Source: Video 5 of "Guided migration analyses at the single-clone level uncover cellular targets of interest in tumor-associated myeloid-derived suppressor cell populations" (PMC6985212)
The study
The authors use time-lapse microscopy to track single myeloid-derived suppressor cells (MDSCs) on microtextured surfaces. The mouse MDSC line MSC-2 is sorted by flow cytometry into three subpopulations: granulocytic (CD11b+ Ly6C-lo Ly6G+), monocytic (CD11b+ Ly6C-hi Ly6G-) and CD11b+ Ly6C+ Ly6G+ cells.

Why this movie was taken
Videos 3 to 5 are cited together for the motility of the sorted subpopulations. The file's own caption does not name the subpopulation; from the order in the text it is probably the CD11b+ Ly6C+ Ly6G+ cells, but this is unsure. The cells sit on PDMS moulded into parallel ridges and grooves (2 µm wide, 2 µm tall, 2 µm spacing), visible as fine diagonal lines. Single panel, greyscale transmitted light on an inverted microscope, with no fluorescent marker visible. The methods state one image every 10 min for over 16 h; the file has 50 frames, so its exact interval and span are unsure. No clock or scale bar is visible in the two frames checked.

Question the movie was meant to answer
What shapes do cells of this sorted subpopulation take on the textured surface, and how, if at all, do they move over hours?

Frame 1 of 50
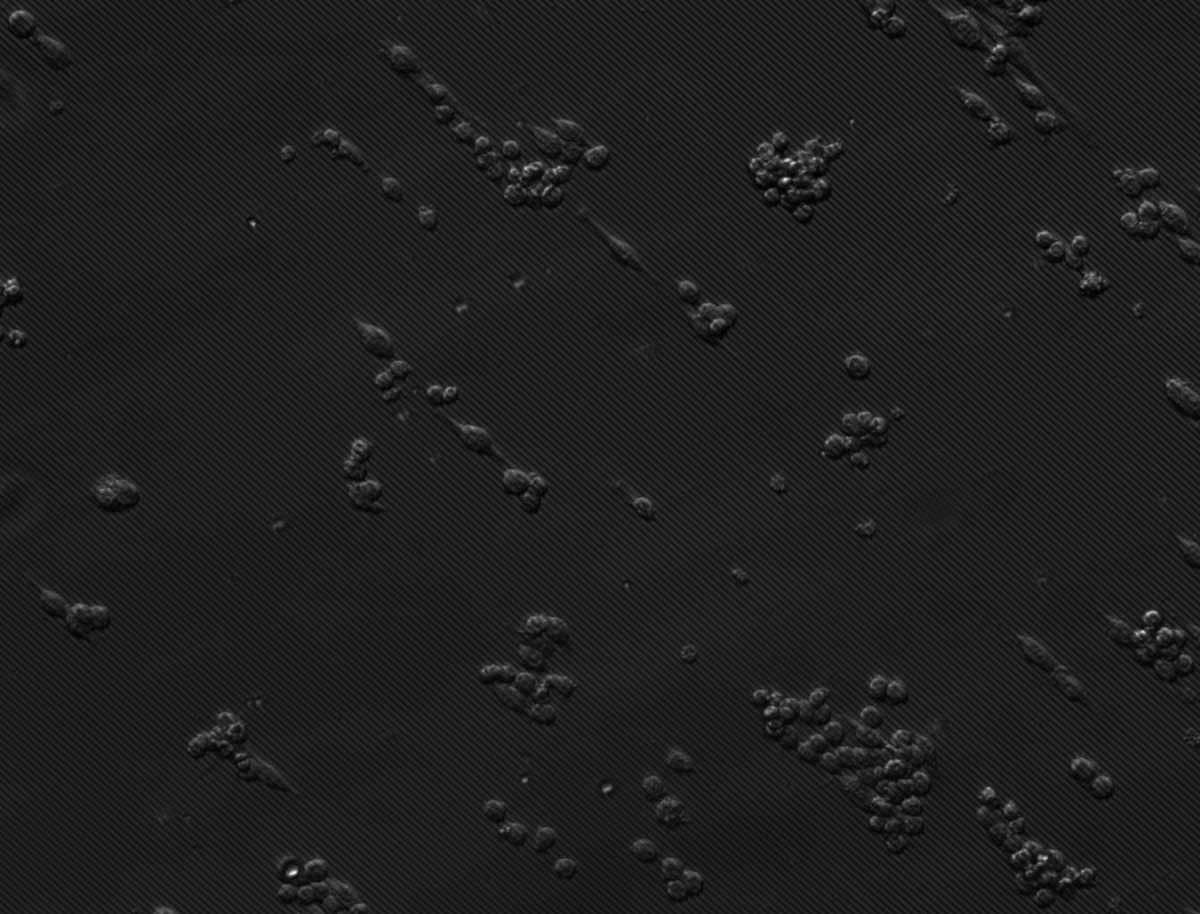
Myeloid-derived suppressor cells are immature myeloid cells that expand in cancer and dampen T-cell responses, so how they travel through tissue matters. These MSC-2 cells, probably the Ly6C+ Ly6G+ sort, rest on PDMS ridges narrower than a cell body, a simplified stand-in for aligned tissue fibres. In other cells, such ridges confine adhesions and actin bundles so that protrusion is favoured along the grooves, which is called contact guidance. The movie asks which shapes this subpopulation adopts and whether the cells actually travel.

The population already holds two shapes. Most cells are round and sit in pairs, short chains or packed clusters, suggesting weak spreading on the substrate and contact with one another. A minority have spread into spindles with tapered ends, some drawn into long thin processes, and their long axes follow the ridges, so at least these cells appear to sense the texture. Several chains of cells also run along the ridge direction. The clusters could come from cell–cell adhesion, local proliferation or clumping at seeding, and the round pairs may be daughters or just neighbours. Round and spindle cells may be different cell types or interchangeable states, and one frame cannot show which, nor whether any cell is moving.

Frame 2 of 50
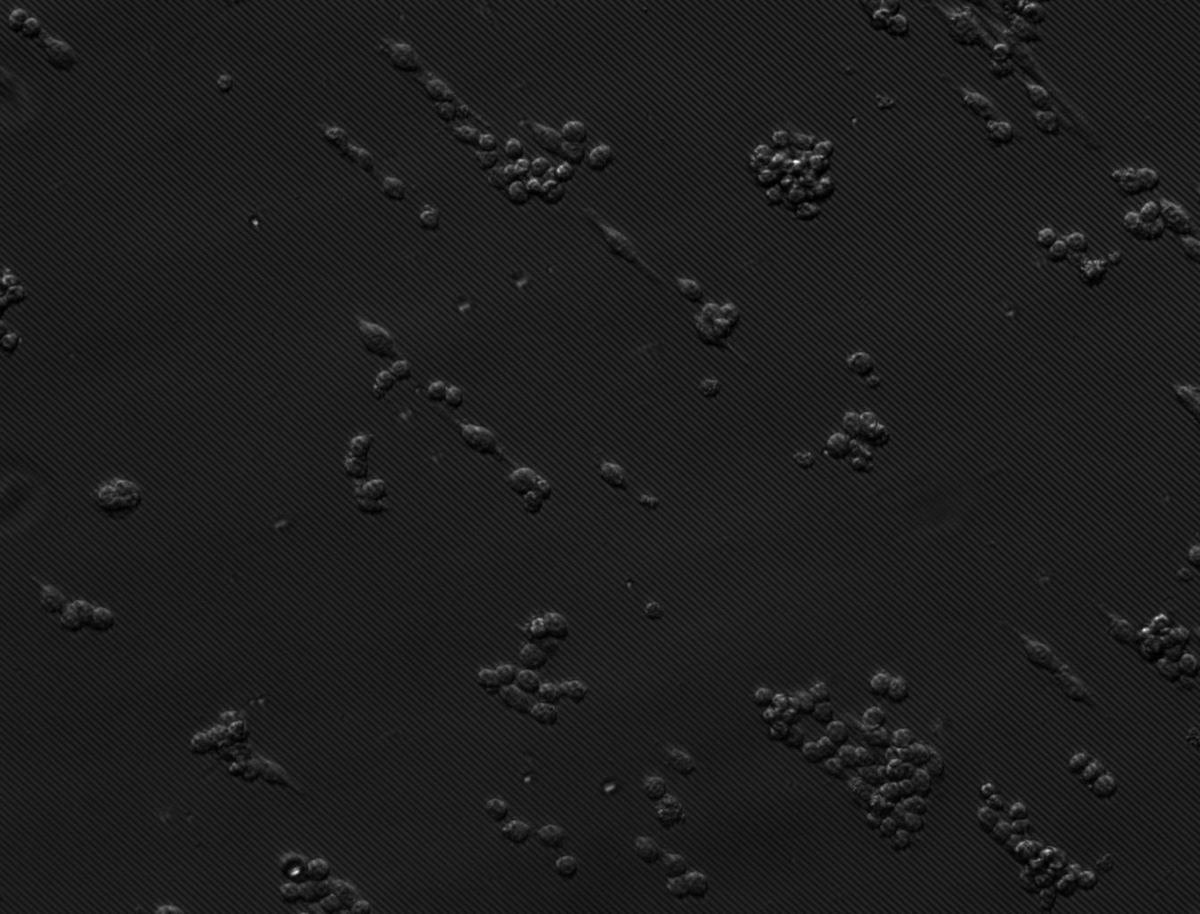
Two kinds of mobility separate over this single interval. Most large round cells and aligned spindles keep their places and neighbours, so they are probably well anchored to the ridges or to one another. The small, irregular, solitary cells do not: nearly all have left their earlier positions, and similar ones now sit elsewhere, some against larger cells. They may be weakly adherent cells crawling fast, as leukocytes can, or loose cells or fragments drifting in the medium. One interval cannot match individuals or show whether they follow the ridges.

One tailed cell near the middle of the field seems to have advanced more than a body length along its leading process, parallel to the ridges, as contact guidance would predict; a small body now lies where it had been. The large rosette has also drawn in its outlying edge, suggesting cohesion between cells.

The population is also dividing. Near the upper-left corner a large sphere gives way to two smaller cells in its place, and at lower right the larger cell of a pair does the same, making a row of three. The drop in size on the spot fits cytokinesis better than a neighbour's arrival.

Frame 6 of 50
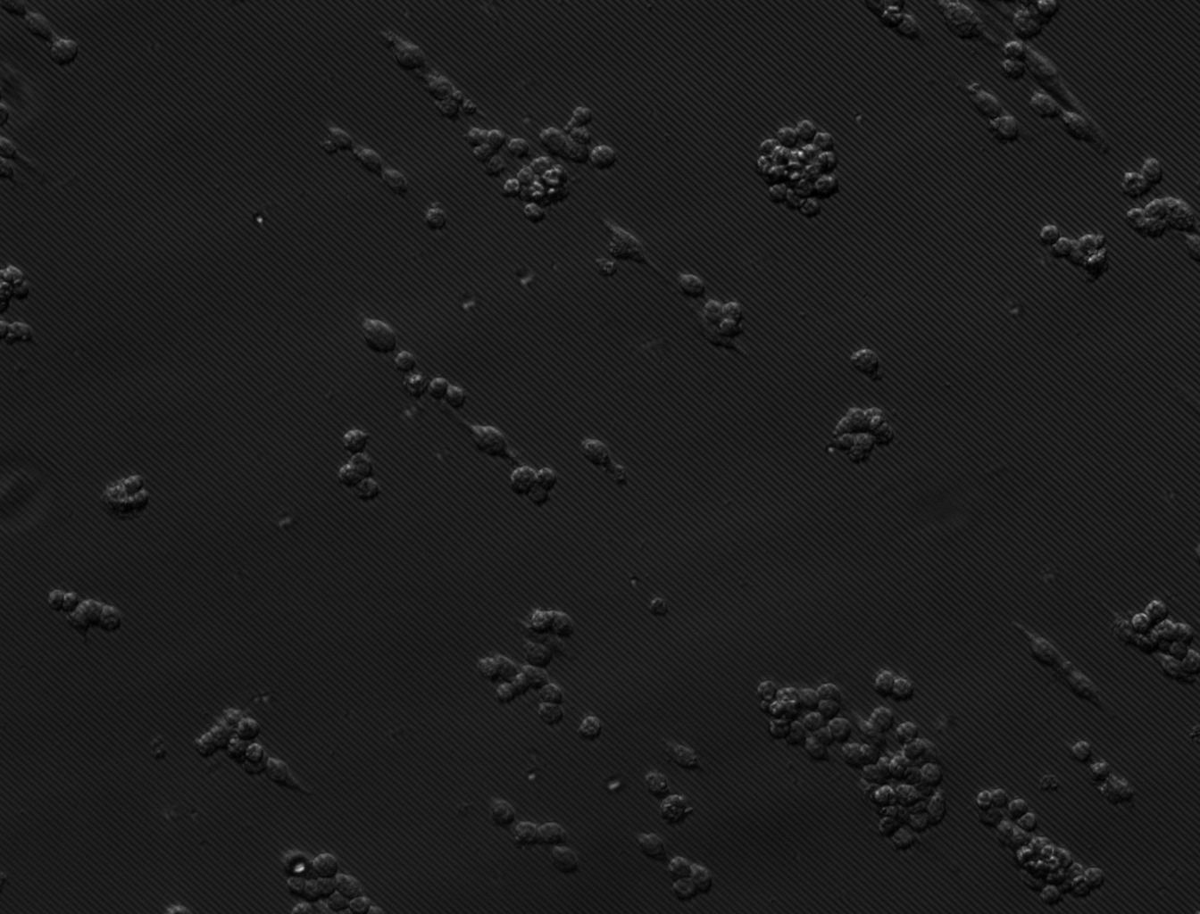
Spindle cells are remodelling their protrusions much faster than they travel. The spindle below the upper elongated cluster retracts its long process, broadens into a triangle beside a small cell, then re-extends a thin process along the ridges while its body barely shifts. From the nearby small cluster, a tapered cell pushes out along the ridges and then draws back. Such cycles probably reflect actin-driven extension followed by myosin contraction, with adhesions too weak or cell contacts too strong for net migration.

A tapered cell also divides. At the left edge, the tapered end of a short chain loses its point, becomes a smooth sphere and then splits into two small cells. Rounding before splitting is the expected course of mitosis. Below the centre, a round cell now stands apart from a cluster whose end had just tapered. Elsewhere, an off-axis group beneath a spindle settles towards single file along the ridges.

Some small irregular cells prove to be steady crawlers. One near the lower right moves on in every frame, by roughly 20 µm if the 4 µm ridge pitch is the scale, on a heading oblique to the ridges; drift would not explain such regular steps while fixed specks nearby stay put.

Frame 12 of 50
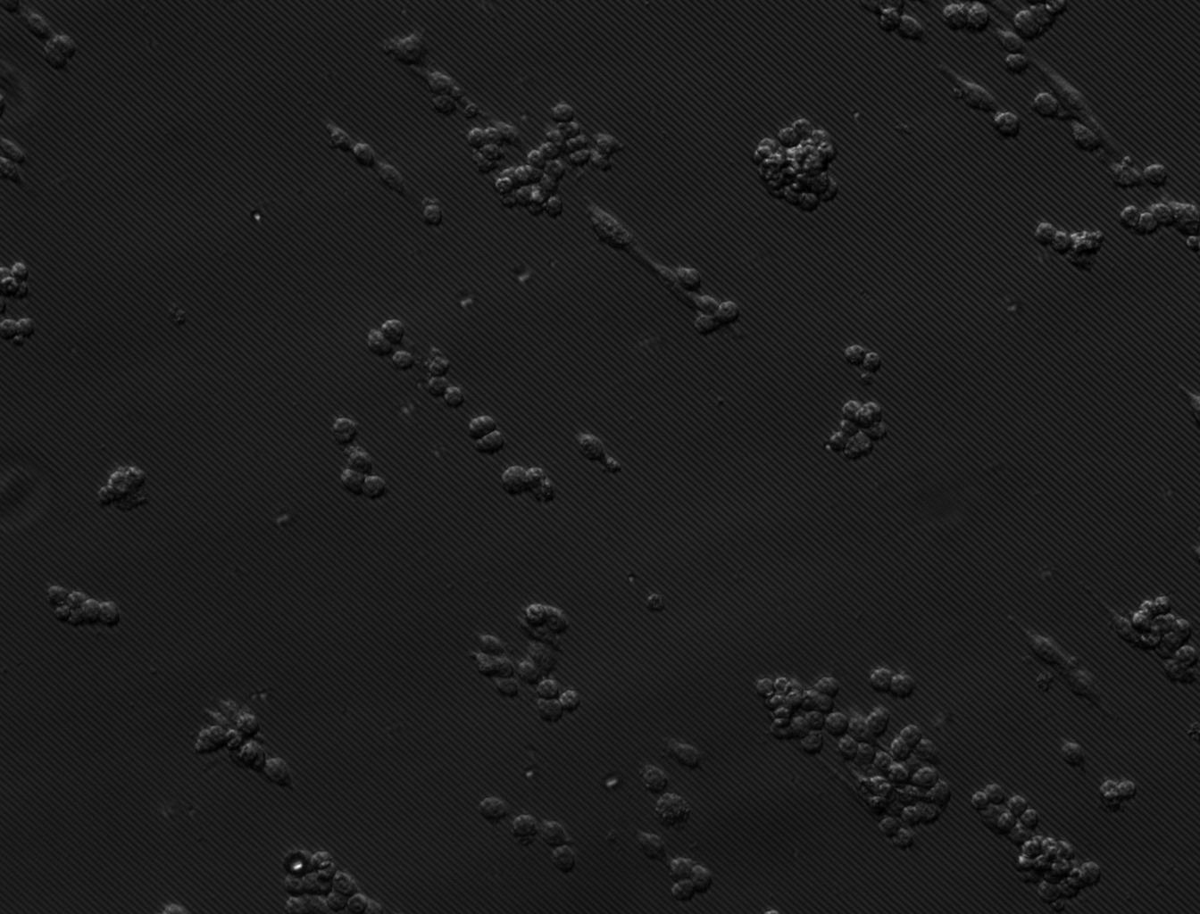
Spindle cells are dividing in place, so local proliferation is at least one source of the round pairs and chains. In the long chain left of centre, the tapered cell at its upper end rounds up, furrows and becomes two cells. A few frames later, the long-tailed spindle farther down loses its process, becomes a smooth sphere and splits into the pair now seen. Near the upper-left corner, another cell that had rounded up also splits. Rounding followed by splitting is the sequence expected of mitosis, in which adhesions loosen (PMC9106588) and cortical actomyosin stiffens (PMC3763371) before cytokinesis. Both daughter pairs in the long chain are still round and have not re-spread.

Movement remains local. The triangular cell below the upper cluster narrows back into a spindle with little body displacement. A flat cell stretches along the flank of the small cluster and sends a tapered tip towards it, so that one strand along the ridges now joins the two. The round cell that stood apart below centre rejoins its neighbours, while at lower right a three-cell row opens into one cell and a pair, so contacts both form and break.

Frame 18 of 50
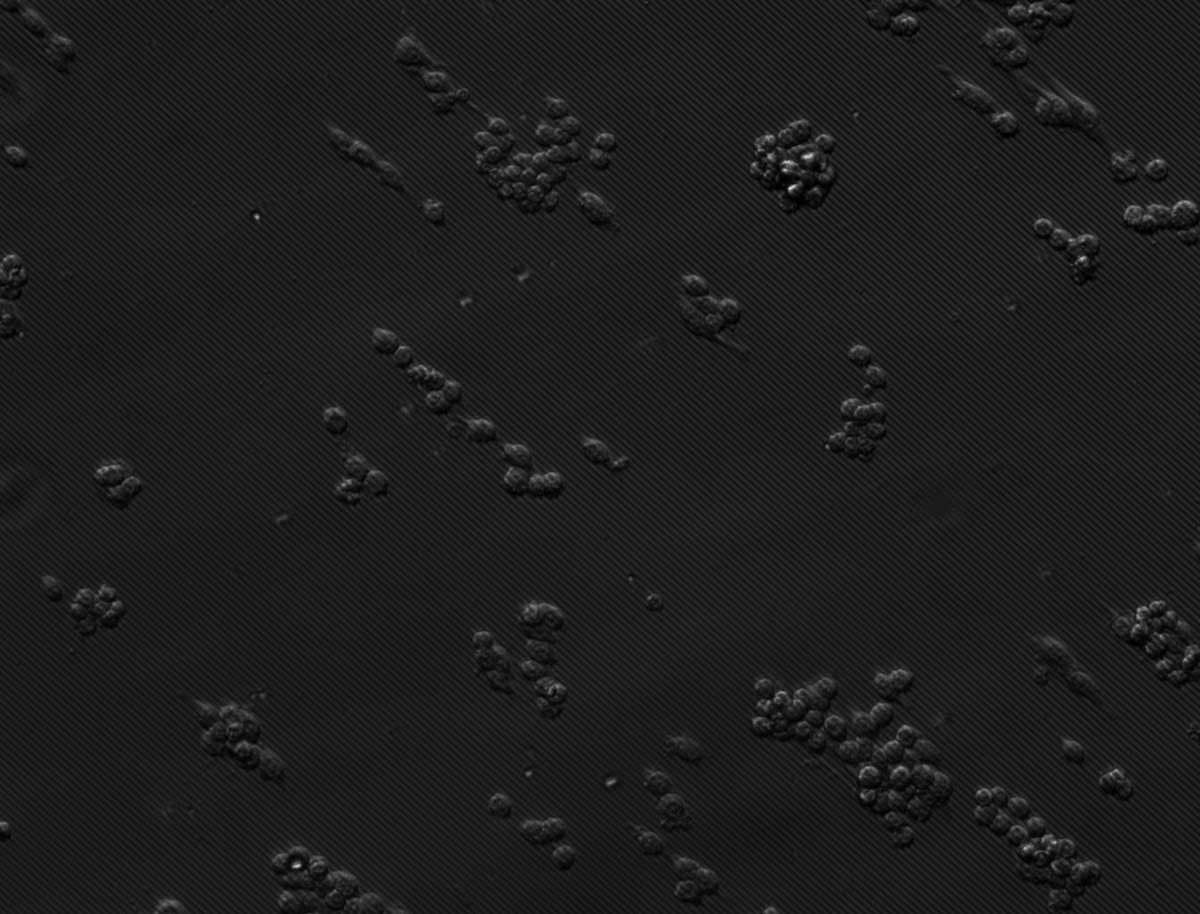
A spindle cell makes a round trip along the ridges. The flat cell on the flank of the small cluster slides out along the strand that joins it to the single spindle, and over several frames its body lies between the two, roughly 30–40 µm from the cluster if the 4 µm ridge pitch is the scale. It then returns: within one frame the strand is lost and the body is back against the cluster, and it passes on along the flank. The single spindle shortens and shifts back towards the upper cluster. Meeting that spindle may have stopped the advance, or tension in a contact never released may have pulled the cell home; the movie cannot separate these. The small cluster then compacts and sends a thin process out its far side, still parallel to the ridges, probably from the same cell.

Division and guidance also link up. In the long chain left of centre, the lower daughter pair separates: one cell first stays rounded while its partner elongates along the ridges and reaches the next cells. Re-spreading after mitosis can thus lengthen aligned chains. Elsewhere, a short row at the left gathers into a rosette, leaving one cell apart, so most movement remains local rearrangement.

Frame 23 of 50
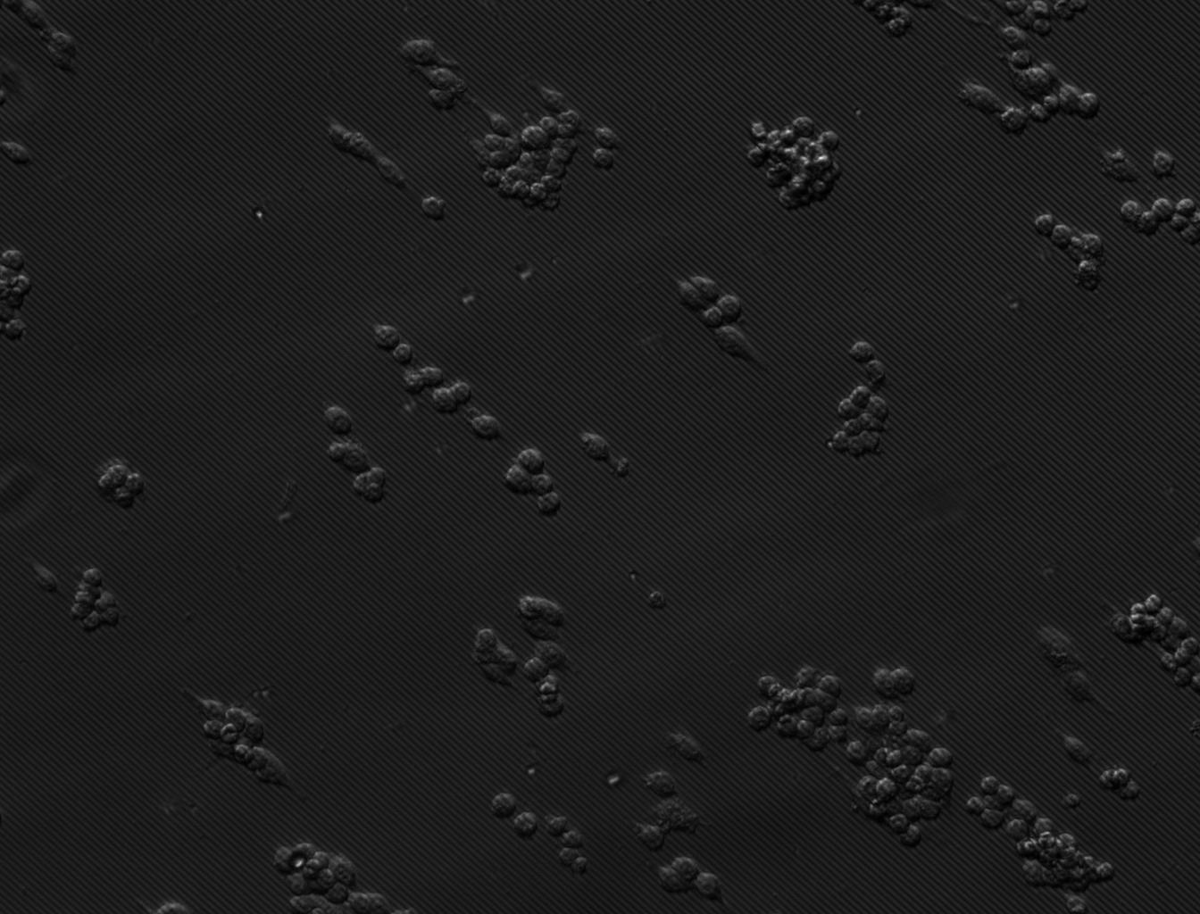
Migration along the ridges continues by a process-first route. The thin process that the small central cluster had sent out is now filled by a cell body, which slides out as a spindle and stays touching its neighbours, so the compact cluster opens into an aligned row. Probably actin-driven extension anchors the tip and myosin contraction then pulls the body forward, while cell contacts limit the advance. The spindle left beside the upper cluster is gone within one frame, most likely drawn back into that cluster.

Cohesion and guidance compete elsewhere. At the left, a three-cell clump draws into line with a nearby round cell, along the ridges, whereas in the long chain a tapered cell rounds up against the end group and a gap opens behind it.

Near the upper right, division replaces a stretched spindle. The long cell shortens, swells into a large sphere and leaves two smaller cells in its place, while a small round neighbour pinches in the middle and also becomes two. Both follow the rounding and halving expected of mitosis, so this is not simple retraction.

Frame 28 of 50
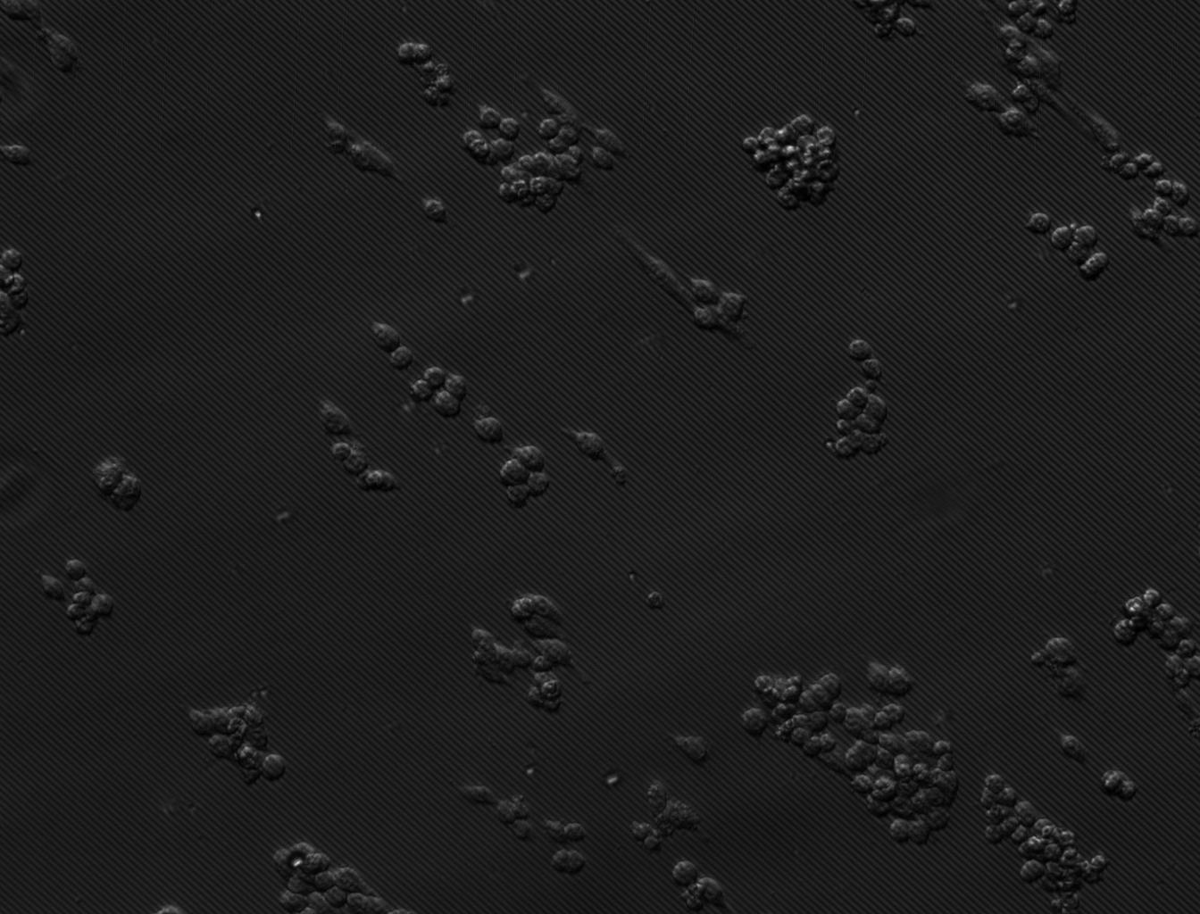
Ridge guidance here sets an axis but not a direction. The small central cluster reverses: the spindle at its lower end is drawn back as the row compacts, then a long thin process grows from the opposite end, along the ridges, and a cell body begins to fill it. The same cell probably slid back along the cluster's flank and repolarised, as on the earlier round trip, although a neighbour could have taken over; overlapping bodies hide which. Symmetrical grooves would permit either direction, so such reversals could limit net travel even in motile cells.

Cohesion is equally changeable. The upper cluster loosens and a group of cells opens away from its main mass, while a neighbouring round pair gives way to a spindle bordering it. In contrast, the long chain's middle cells gather into a rosette, and the two lobes of the large lower cluster stay joined by only a few cells. Near the upper right, a cell left by the recent division probably flattens again and stretches into a spindle that bridges neighbouring groups along the ridges, so division does not end spreading there.

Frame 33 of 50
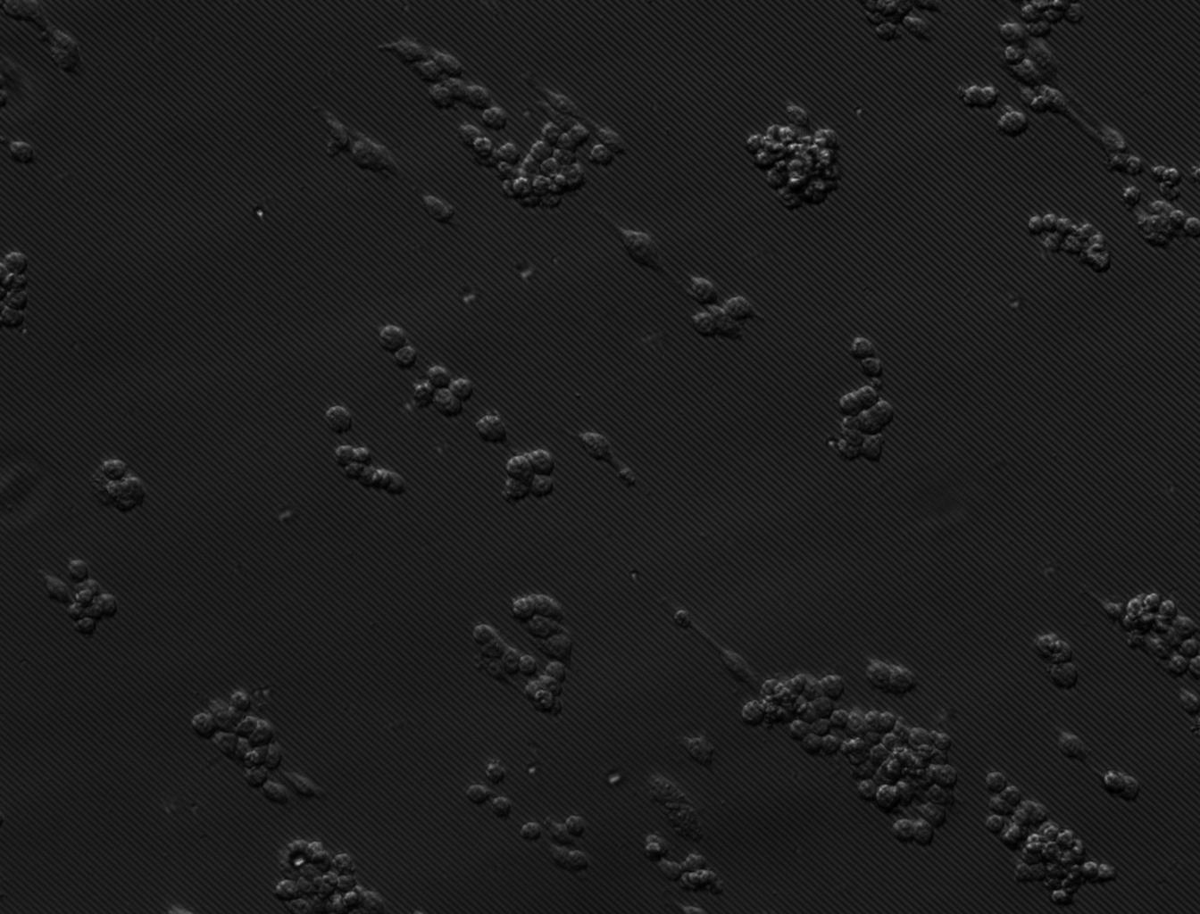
Spindle cells can pull as well as crawl. Within one frame the large lower cluster sends a long thin process along the ridges that reaches a small round body which had barely moved. Over the next frames that body shifts about one cell diameter back toward the cluster, while a cell body emerges into the base of the process. Probably the tip adheres to it and myosin contraction then hauls on a load too weakly anchored to resist. Whether it is debris or a small cell is unclear.

Near the centre, the cell body filling the upward process slides out and clears its cluster, leaving at most a thin trailing strand, so cell contacts do not always halt the advance. The loosened upper cluster and a small neighbouring group join into one aligned chain with a tapered tip, so cohesion and guidance can cooperate.

At lower right, the upper cell of a flattened pair, already round, gives way to two smaller cells, so division continues. Left of the large lower cluster, a cell loses its crisp outline beside a partner that was already flat and granular; they are either dying or spreading very thin.

